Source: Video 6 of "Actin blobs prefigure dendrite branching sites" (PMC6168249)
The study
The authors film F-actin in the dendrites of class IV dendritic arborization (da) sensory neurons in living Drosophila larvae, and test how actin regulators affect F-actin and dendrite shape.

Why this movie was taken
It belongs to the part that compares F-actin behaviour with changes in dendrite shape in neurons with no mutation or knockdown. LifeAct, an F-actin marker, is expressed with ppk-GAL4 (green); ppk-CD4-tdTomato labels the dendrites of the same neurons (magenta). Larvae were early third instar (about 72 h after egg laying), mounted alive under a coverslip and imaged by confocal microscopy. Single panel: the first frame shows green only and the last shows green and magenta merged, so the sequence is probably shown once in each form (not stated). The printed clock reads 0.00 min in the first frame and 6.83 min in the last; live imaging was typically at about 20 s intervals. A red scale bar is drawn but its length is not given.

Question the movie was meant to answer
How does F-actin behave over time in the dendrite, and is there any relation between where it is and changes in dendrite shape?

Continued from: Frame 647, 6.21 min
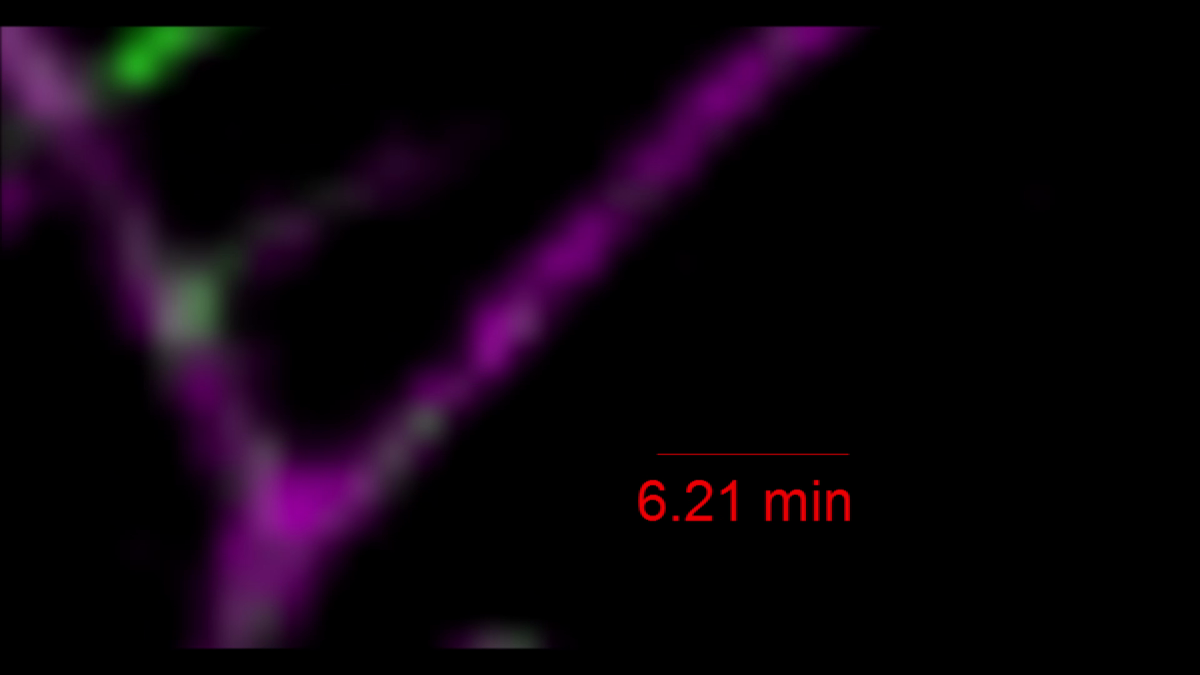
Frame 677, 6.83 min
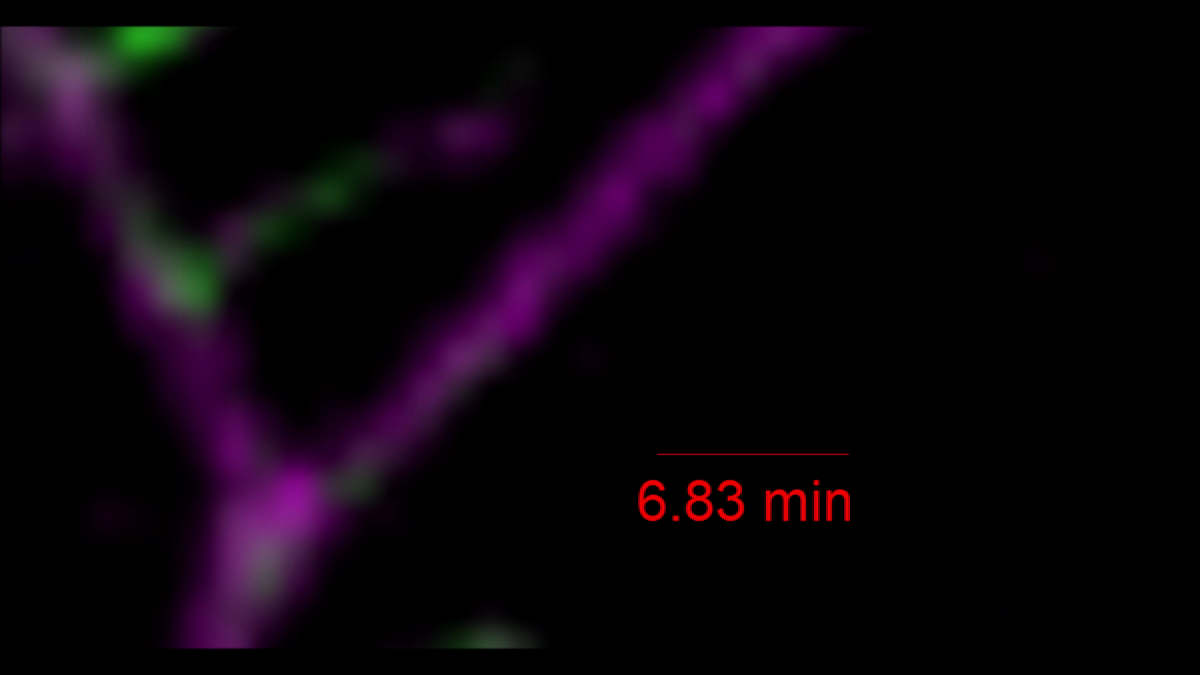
The new branch is filling with F-actin up to its advanced tip. By 6.53 min its membrane reached nearly three times as far from the shaft as at first sight at 5.28 min, about twice the drawn scale bar, with a LifeAct focus partway along. By 6.83 min the membrane has stopped advancing, while F-actin fills a longer middle stretch and faint segments follow the process to its end. Faint LifeAct beyond the bright membrane spot is accompanied by weak, curved membrane, so it probably marks the true tip. Extension was fastest at the start and then paused as F-actin caught up; polymerisation within the process may stabilise it.

The basal patch spreads along the shaft away from the fork and stays the densest part of the new branch, but it is only about half as bright as at its 5.28 min peak. The site that preceded the branch therefore keeps some F-actin after the burst has passed. F-actin also rises in the stem beneath the fork without an outgrowth. Across the movie, dense F-actin came before this one visible branch, but most patches formed and dispersed without one: F-actin may mark permissive sites, but it does not by itself predict branching.

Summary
Class IV da neurons extend a branched nociceptive arbor whose shape depends on membrane, microtubules and actin. Here F-actin forms short-lived patches that brighten, spread and disperse, some within one 19 s step and one lingering for almost two minutes, while CD4-tdTomato remains largely continuous. The patch at the thinner branch's base vanished between 0.00 and 0.31 min. F-actin then built up at the fork (1.24 min) and in the shaft (2.17–2.48 min), and a fading remnant stayed in the lower shaft until about 4.35 min. Patches thus lay successively farther from the fork, with reversals. Transport is not excluded, but at 4.97 min a strong patch formed farther up as LifeAct along the whole shaft more than doubled within 19 s, so local assembly is likely. No membrane twig was visible there. By 5.28 min the patch was triangular with a short membrane-marked arm, and by 5.59 min a thin branch extended from it. Nearly all LifeAct dipped at 5.90 min, probably through larval movement. By 6.83 min the branch was nearly three times its first length and carried F-actin along most of it, with a patch about half as bright as before still at its base.

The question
The movie answers this partly. It clearly shows that F-actin is dynamic: the patches at 0.00, 2.48, 4.35 and 4.97 min occupy different places or differ in strength. For shape, the merged frames from 4.97 to 5.59 min show F-actin gathering where a branch then emerges, about one 19 s step before detectable membrane outgrowth; 6.83 min shows the branch maintained. No membrane was detectable beside that stretch at any earlier time, which favours new growth. F-actin therefore preceded branching at this site. However, this is a single event, and most patches produced no branch; the same stretch held about 60% as much LifeAct at 2.48 min without one. Apparent swelling at patches is mostly confounded by blur, larval movement and channel offset; the best case is a membrane outline about a quarter wider at 4.97 min. Causation is not tested.

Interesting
1. The basal patch fell to about half its 5.28 min peak once the branch was out (6.21–6.83 min), but did not vanish. A nucleation burst may start the branch and then wane; in other work tagged Arp3 declines at the base of new class IV branches (PMC8534399), and Spire drives a burst just before outgrowth (PMC12516318). Confidence is moderate for the decline, low for the molecule. Test: image tagged Arp3 or Spire with LifeAct, and inhibit each acutely before and after emergence.

2. Membrane and F-actin ended together at 5.28 min, membrane led from 5.59 to 6.53 min, and they ended together again at 6.83 min, when extension paused. Sparse filaments may lead growth, with F-actin filling in behind to stabilise the twig. Confidence is low to moderate, because the two markers can be offset by movement. Test: fast volumetric imaging with simultaneous channels and a second actin probe, across many twigs.

3. The thinner branch kept continuous membrane of nearly constant width with little F-actin (2.48 min), whereas the side branch at the other junction was often F-actin-rich and membrane-poor (6.21 min). Microtubules may support the former, and the latter may be younger or more dynamic. The contrast is fairly secure; the explanation is a guess. Test: add a microtubule marker, track branch age, and measure the ratio of LifeAct to membrane signal.

